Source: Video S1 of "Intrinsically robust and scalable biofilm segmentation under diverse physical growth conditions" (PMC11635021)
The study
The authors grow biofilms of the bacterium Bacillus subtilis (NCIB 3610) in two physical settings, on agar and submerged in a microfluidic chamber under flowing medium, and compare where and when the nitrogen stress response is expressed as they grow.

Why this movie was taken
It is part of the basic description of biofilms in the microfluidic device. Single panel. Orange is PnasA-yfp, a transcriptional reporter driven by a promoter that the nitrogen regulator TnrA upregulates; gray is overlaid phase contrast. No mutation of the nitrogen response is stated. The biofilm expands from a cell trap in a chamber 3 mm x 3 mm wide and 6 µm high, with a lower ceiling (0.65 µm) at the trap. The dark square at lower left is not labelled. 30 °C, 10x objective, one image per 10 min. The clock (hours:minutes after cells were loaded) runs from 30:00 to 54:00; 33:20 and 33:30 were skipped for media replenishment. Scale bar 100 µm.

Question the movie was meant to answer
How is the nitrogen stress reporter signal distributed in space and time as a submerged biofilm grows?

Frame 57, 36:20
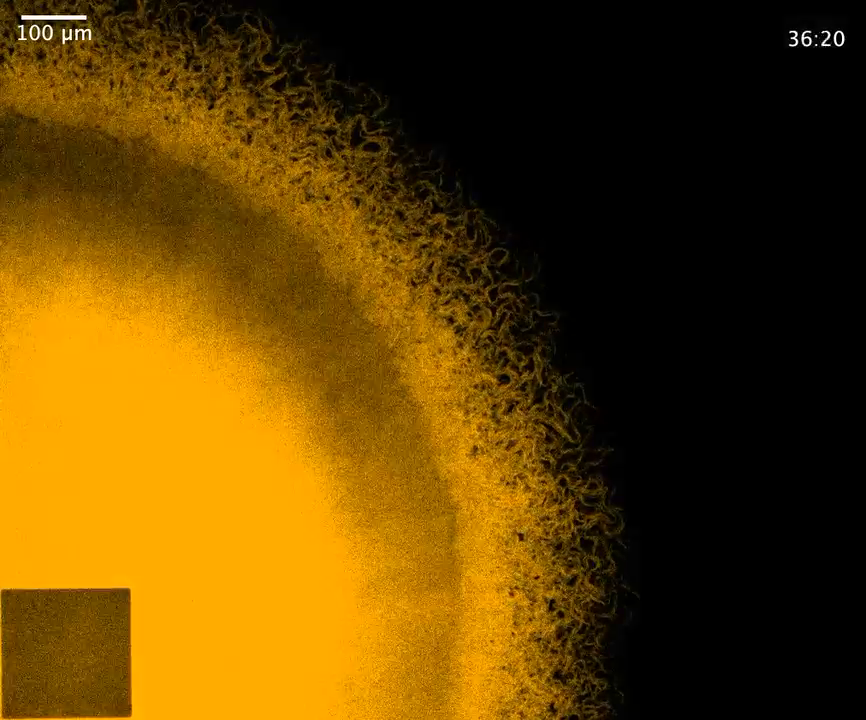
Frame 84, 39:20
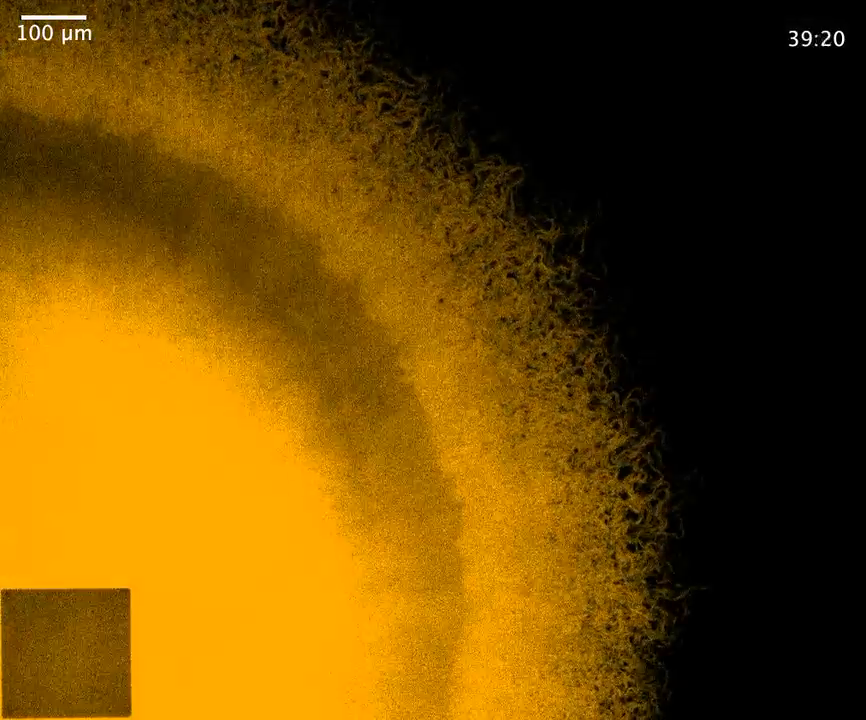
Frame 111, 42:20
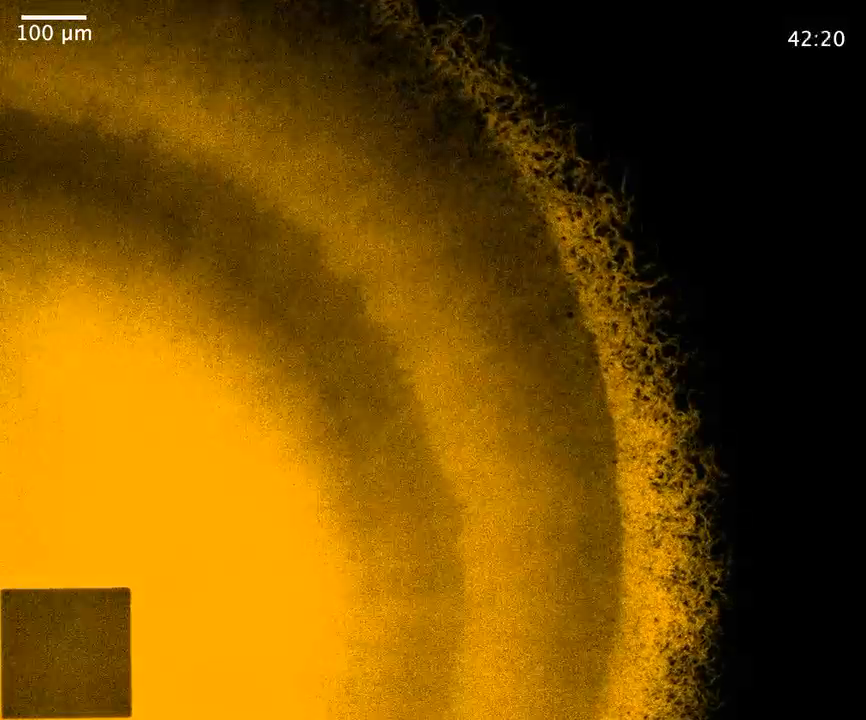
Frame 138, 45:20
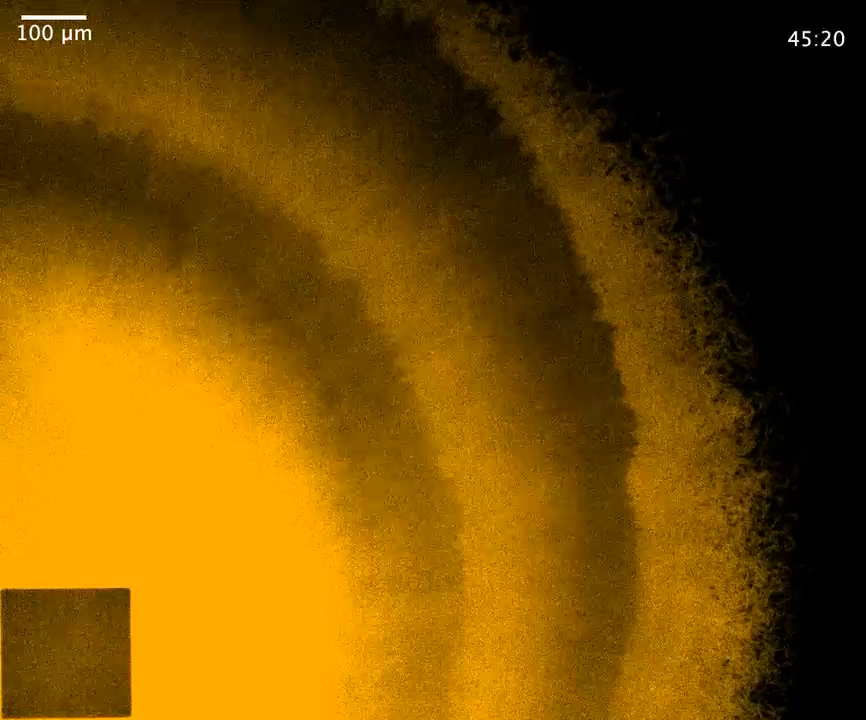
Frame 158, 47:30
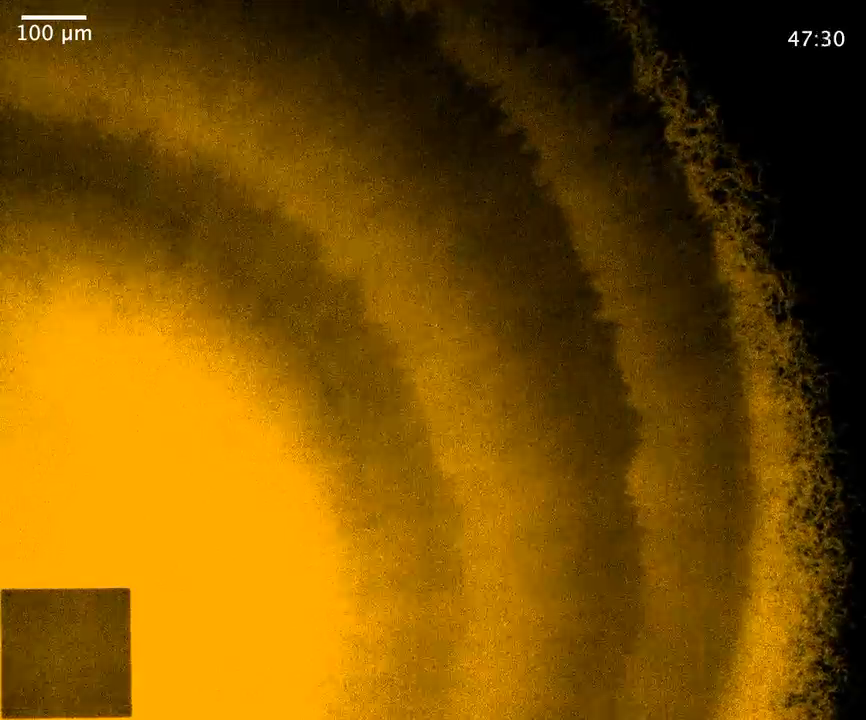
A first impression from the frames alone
Edge expansion slows while its nitrogen reporter rises, then speeds up as the reporter falls. Seen: the front gains only about 10-20 µm per hour around 36-37, 42-43 and 48-49 h, when rim cells are brightest, and runs faster between, up to about 45 µm in the hour before 45:20. The association recurs in three cycles. Inference: growth and nitrogen limitation may be coupled, with shortage slowing division and inducing nasA, then relief allowing growth that dilutes YFP. In other B. subtilis biofilms, growth oscillates through metabolic dependence between edge and interior. The order matters: slow growth alone raises stable YFP per cell, so part of each pulse could be reduced dilution, not new expression.

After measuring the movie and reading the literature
One biofilm's edge nearly stalls around reporter pulses
In one of the two biofilms filmed, the edge slowed about every six hours and the nitrogen-stress reporter at the rim peaked within about an hour, but the other biofilm pulsed its reporter without its cell edge slowing.

The test that matters most went against a general claim. Video S2 shows a second biofilm in phase contrast, where the cell edge does not depend on the reporter. Its reporter pulses strongly, yet the edge advances at 36-49 µm/h without following it (0 of 1 repeats). The same kind of measure on equal-width strips recovers Video S1's cycle in 6 of 6 strips, though a noisier S2 measure leaves room for a weak effect.

In Video S1 the edge does not advance steadily. It slows to about 18 µm/h at 36.8 h (17 of 17 directions) and 13 µm/h at 42.3 h (13 of 15), and again near 48.3 h (3 of 7, the rest lost at the limit of view or window). Between, it reaches about 43 and 54 µm/h. Faint edges give the same result and the stage is still. An extra, weaker dip near 34.5 h does not fit a six-hour rhythm.

The rim reporter pulses clearly with the second and third slowdowns, only weakly with the first. Speed halves its fall before the reporter halves its rise in 11 of 13 directions, then 5 of 5, by about half an hour. The reporter had nevertheless begun to rise before the stall, so the order of events does not settle which drives which. During the stall, signal per covered pixel rose 1.45-fold and covered area 1.26-fold. New expression is therefore likely, but cell mass was not measured and the mesh was filling in.

Two other doubts remain. S1's gray overlay is too faint to be sure that dark leading cells are seen; in S2 that dark margin makes the YFP edge fluctuate when the cell edge does not. And whole-field brightness and sharpness change around each stall, with small steps at similar times in S2, so an outside event could be involved.

Seen: a visible edge that slows and a rim that pulses, in one biofilm. Untested: nitrogen shortage as cause, the direction of cause, and whether front advance equals growth. The paper averages speed; its Fig. S1 plots a gently stepped edge over a reporter kymograph without comment. Periodic pausing of expansion is already described for this species in flow cells. What is left is its timing against a nitrogen reporter, in 1 of 2 biofilms. Edge tracking in the authors' 32 ringed biofilms and in gltA and tnrA(M96A) strains, with pump and focus logs, would decide.

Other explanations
1. A supply, pressure, temperature or focus change times the stalls. FOR: trap-square brightness dips near 33.5, 36.3, 42.2 and 48.3 h, sharpness falls at about 36-38, 42 and 48 h, with stepwise recoveries; detrended speed correlates 0.56 with brightness and 0.50 with sharpness; S2 has small phase-brightness steps at 36.7-37.7, 41.8-42.3 and 47.2-47.5 h. AGAINST: the correlation with rim YFP is stronger (-0.83); blur cannot hide about 65 µm of missing advance between 41 and 43.5 h; the front does not leap forward when sharpness returns; S2 did not slow at those times. Whether both movies share a device or day is unknown. Probability as main driver 0.3.

2. The tracked edge is a YFP edge and dark leading cells are missed. FOR: in S2 the gap from phase edge to YFP edge varies from about 30 to 115 µm, and its YFP edge fluctuates 27-64 µm/h (CV 0.21) while the phase edge does not; S1's gray overlay is weak and compressed; Fig. S1 shows a wide dark margin. AGAINST: faint-edge and blue-channel measures in S1 show the same cycle, and the front slows as the rim brightens, opposite to a simple threshold effect. Probability for most of the cycle 0.25.

3. The pulse is only reduced dilution. Not fully excluded, since cell mass was not measured and the mesh fills in. AGAINST: signal per covered pixel rose 1.45-fold in the stall and was rising before it; S2 pulses at constant speed. Probability as main cause 0.1; as a contributor, likely.

4. Packing: the mesh fills in during the stall, so mass may grow while the edge waits. Covered share of the envelope rose from about 0.83 to 0.97 between 39.7 and 44.2 h. Not separable here. Probability 0.15.

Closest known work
Nearest opened: PMC12694845 (agent-based model; passages read). It describes B. subtilis flow-cell biofilms that, past a threshold size, grow periodically, pausing when the exterior is depolarised, with glutamate as nitrogen source, citing Liu et al. SAME: periodic pausing of the edge in a flow cell on glutamate. DIFFERENT: potassium and membrane-potential signalling, no TnrA or nasA reporter. LEFT AS NEW: timing of an edge slowdown against a nitrogen-stress reporter pulse, in one biofilm, and a second biofilm where the pulse occurs without it.

PMC11635021 (source, opened): same reporter and biofilms; rings and average growth, no pulsed expansion analysed.

PMC8857140, PMC7062081, PMC7101430: abstracts only; models of oscillatory growth or metabolism in these biofilms, no nitrogen-stress reporter mentioned in the opening shown.

Recalled, not opened: Liu et al. 2015 (my guessed id was not in the open collection) and Chou et al. 2022 (not found). Either may already relate growth to nitrogen stress; this could not be checked.

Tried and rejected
Two phase-contrast edge measures in S2 were unreliable and were replaced by a filled mask including saturated halos, with drift correction. The 50%-coverage version of that edge is noisier: it ranges about 34-63 µm/h after 37 h and has a fast spell near 45.7 h, when rim YFP is low, so a weak effect in S2 is not excluded. Hourly S2 gains range 30-51 µm without matching the reporter. CFP could not mark the edge, because of a glow at the right of the field. S2's debris field drifts 31 px (41 µm), mostly before 36 h, so early speeds were not used. S1 values after about 48-50 h were dropped, since the front leaves the view. The jump at 33:40 follows skipped time points and was not counted.

My first draft said YFP rose 3.7-fold 'while the front stalled'; half of that rise came before the stall. It is replaced by the 41.2-43.2 h numbers. A matching coverage test on the third pulse was not usable because the front left the measured zone.

